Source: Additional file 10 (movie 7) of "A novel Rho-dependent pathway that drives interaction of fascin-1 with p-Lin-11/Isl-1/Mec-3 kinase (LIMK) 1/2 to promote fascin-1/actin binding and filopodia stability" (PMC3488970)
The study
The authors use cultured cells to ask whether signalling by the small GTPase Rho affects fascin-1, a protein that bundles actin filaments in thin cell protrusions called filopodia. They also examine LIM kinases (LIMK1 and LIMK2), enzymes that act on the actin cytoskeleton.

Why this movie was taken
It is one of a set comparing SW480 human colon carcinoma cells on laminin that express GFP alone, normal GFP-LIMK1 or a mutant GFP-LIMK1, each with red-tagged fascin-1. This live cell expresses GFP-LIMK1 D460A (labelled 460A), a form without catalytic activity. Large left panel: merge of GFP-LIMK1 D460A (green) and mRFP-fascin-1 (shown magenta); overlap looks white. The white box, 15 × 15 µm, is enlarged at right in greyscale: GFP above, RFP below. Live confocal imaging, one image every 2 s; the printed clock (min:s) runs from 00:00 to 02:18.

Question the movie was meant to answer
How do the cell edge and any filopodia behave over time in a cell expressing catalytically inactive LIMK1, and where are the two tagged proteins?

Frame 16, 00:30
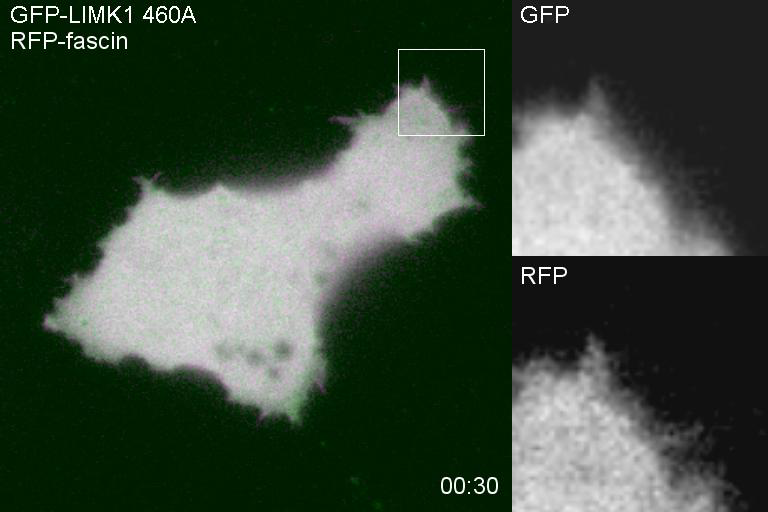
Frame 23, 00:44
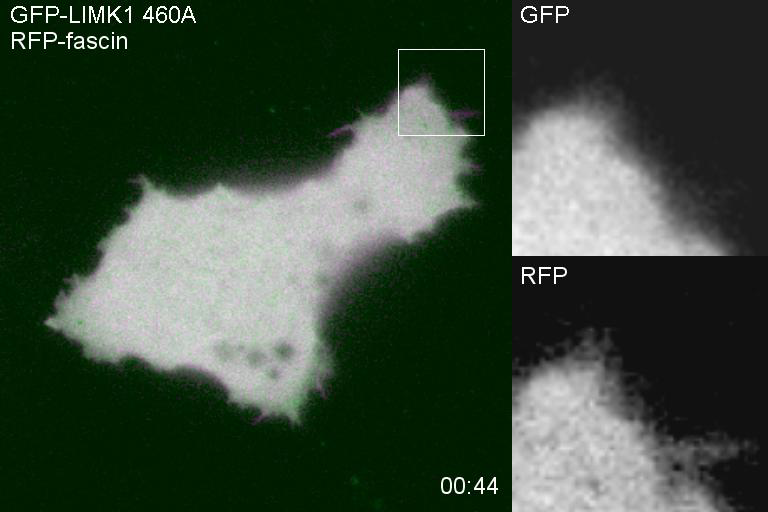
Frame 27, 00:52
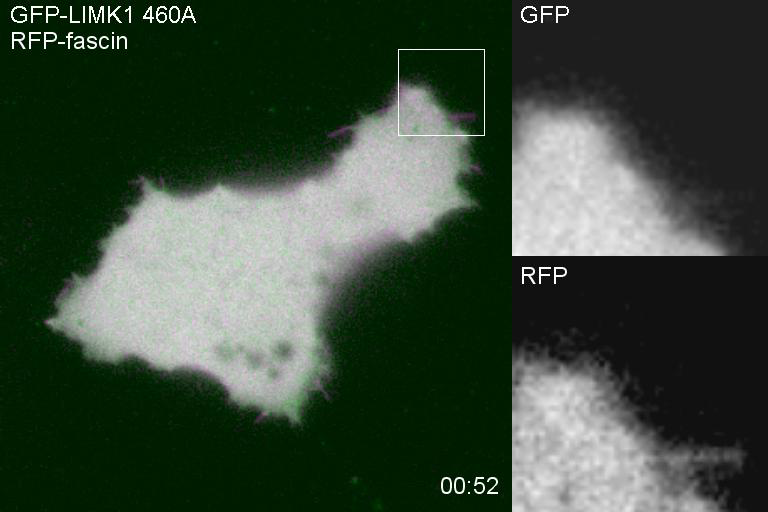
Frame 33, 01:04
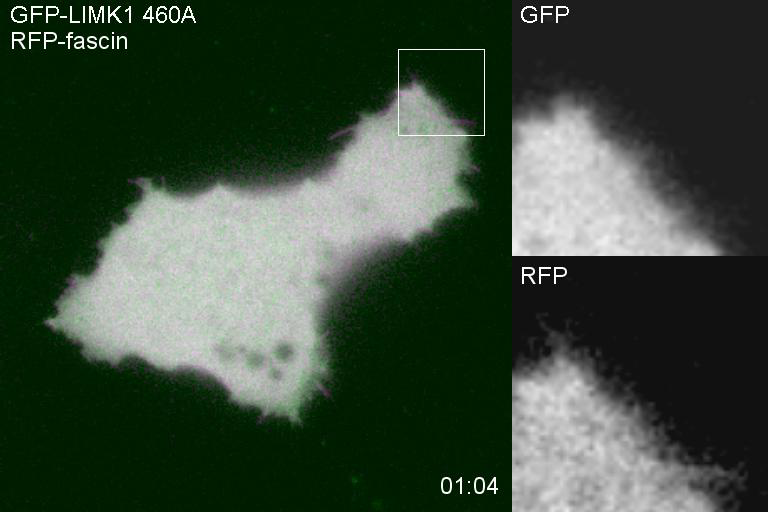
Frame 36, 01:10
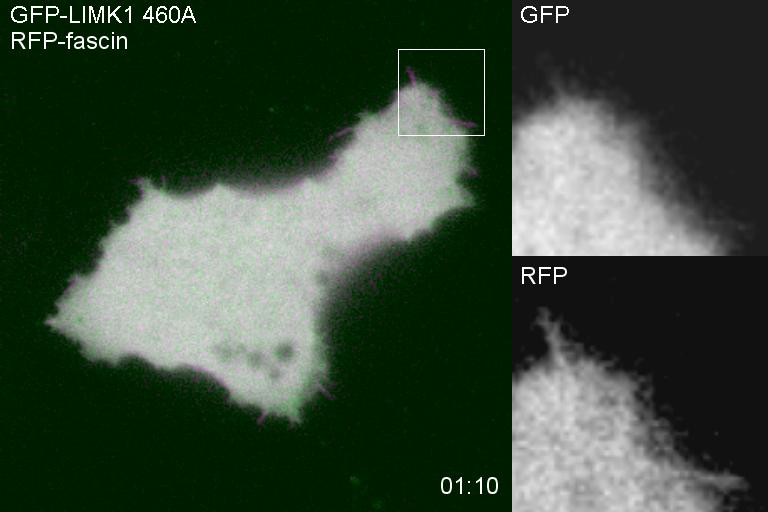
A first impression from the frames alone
Lateral filopodia on both sides of the lobe travel or lean away from its tip. Seen: the fascin-outlined flank filopodium keeps a straight shaft while its base shifts away from the lobe tip and its exposed length shrinks. On the other side, the shoulder spike sweeps toward the main body and merges with the margin. The two move away from the tip on opposite sides while the body stays almost still, so whole-cell drift does not explain it. Inference: rearward cortical actin flow or myosin pull along the lobe carries weakly anchored bundles. A tip that feeds bundles backward would also link filopodium loss to movement as well as to disassembly. Tilt and focus change could account for part of the apparent shortening.

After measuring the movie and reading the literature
Leaning filopodia slide sideways along the cell edge
Two fine protrusions on either side of a cell lobe really do slide or swing away from its corner, and in a control cell filopodia mostly slide toward the side they lean to, as already known for protrusions thought to be carried by inward-flowing actin.

The movement is real for 2 of 2 named filopodia in this one cell. On the right face of the lobe a fascin-rich filopodium travels 2.8 µm sideways in frames 18-37 at 4.9 µm/min (95% CI 4.6-5.5), mostly as a translating straight shaft. On the left a spike first pivots about 24 degrees within 8 s, then creeps at about 2.2 µm/min until it lies against the margin. Cytoplasmic landmarks shift less than 0.4 px in that time.

The shortening needs a different reading. The right filopodium loses about 3 µm of exposed length while its tip retreats only about 0.7 µm. The margin is almost fixed and oblique, so the base slides outward along it. Blur at frames 28-29 and sudden appearance near frame 17 suggest focus contributes.

The cause is untested: actin flow, myosin and adhesion were not imaged. The proposed rule, that a lobe tip sends filopodia backward, does not generalise: moving tracks split 6/6 toward and away from convex corners here and 17/16 in the GFP cell. Sliding toward the side of lean fits better. Both targets lean away from the corner and move away from it. Across other cells the sign agrees in 34/38 GFP tracks and 13/14 T508A tracks; wild-type LIMK1 has too few movers (3/4), and D460A gives 5/7. With the two targets removed, D460A alone is significant at only one of three contour offsets. So the GFP cell carries the test, and this cell by itself cannot separate lean from apex. Repeated-frame and drift controls do not create the positive slope, though the T508A null shows a negative rank correlation.

The relation is known. Retrograde flow carrying a tilted bundle gives lateral velocity equal to flow times the tangent of tilt, and blebbistatin slows both (PMC7296148). Bilateral rearward-moving filopodia were described in melanoma cells, where myosin II did not seem necessary for the lateral step (PMC2910478).

The source paper reports collapse of D460A filopodia and plots maximum tip displacement (Fig 8); neither its Figs 7-9 nor S1-S3 separates lateral drift.

One lead remains: drift per unit lean is lower in the wild-type LIMK1 cell than in GFP. T508A is equally slow and each construct is one cell, so I rate it 0.1. Overall: a sound observation of ordinary filopodial behaviour.

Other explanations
1. The lobe tip feeds bundles backward (first reader). For: both targets and a third at row 168-178 move away from the upper corner. Against: 6/6 split here and 17/16 in GFP. In this one lobe lean and 'away from apex' coincide for the targets, so this cell alone cannot separate them. 0.15.
2. Pivoting, tilt or focus change. For: the left spike rotates about 24 degrees in 8 s; the right one appears within about 3 frames and blurs at frames 28-29. Against: sustained right-side translation. Contributes; 0.2 as the main cause.
3. Whole-cell or stage drift: excluded. <0.02.
4. Retraction or collapse: the right tip retreats only about 0.7 µm while exposed length falls about 3 µm. Minor there; not measured for the left spike.
5. Margin protrusion swallowing the shafts: margin nearly static to frame 36 at fixed rows; the shoulder broadens later. Minor.

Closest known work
Nearest: PMC7296148 (opened): fibroblasts on disks; lateral velocity = retrograde flow x tan(tilt), citing Oldenbourg 2000; blebbistatin slows both. Same: the law tested here. Differs: flow measured directly, short bundles, no LIMK.
PMC2910478 (opened): B16F1 melanoma; oblique lateral filopodia move along the lamellipodium or toward the cell body, on both sides of the cell; myosin II 'does not appear to be necessary for lateral movement'. Same: bilateral rearward sliding. Differs: migrating lamellipodia.
PMC2654150 (opened): LIMK1 overexpression attenuates actin disassembly and serum-induced edge assembly in XTC cells; no filopodia.
PMC8960877 (listing only): filopodia rotate and twist; a lead for the left pivot.
PMC3488970 (source, opened): reduced tip displacement with WT LIMK1.
Left as new: only the same kinematics in SW480 cells with LIMK1 constructs, and an untested lead on LIMK1 and drift per lean.

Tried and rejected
Apex-centred rule: not general (6/6 here, 17/16 GFP), though apices were set automatically and some main-movie tracks lie in out-of-focus haze. Stage drift: rejected. Repeated-frame and drift nulls: no positive slope above 0.03, but the T508A repeated-frame null had a negative rank correlation (-0.52, p=0.002), so rank statistics there are less clean. Haze excluded, targets removed, three contour offsets: GFP robust; D460A without targets significant at 1 of 3 offsets. Axial retraction as the main cause of right-side shortening: rejected. Direct actin-flow measurement: not possible in these fascin movies.

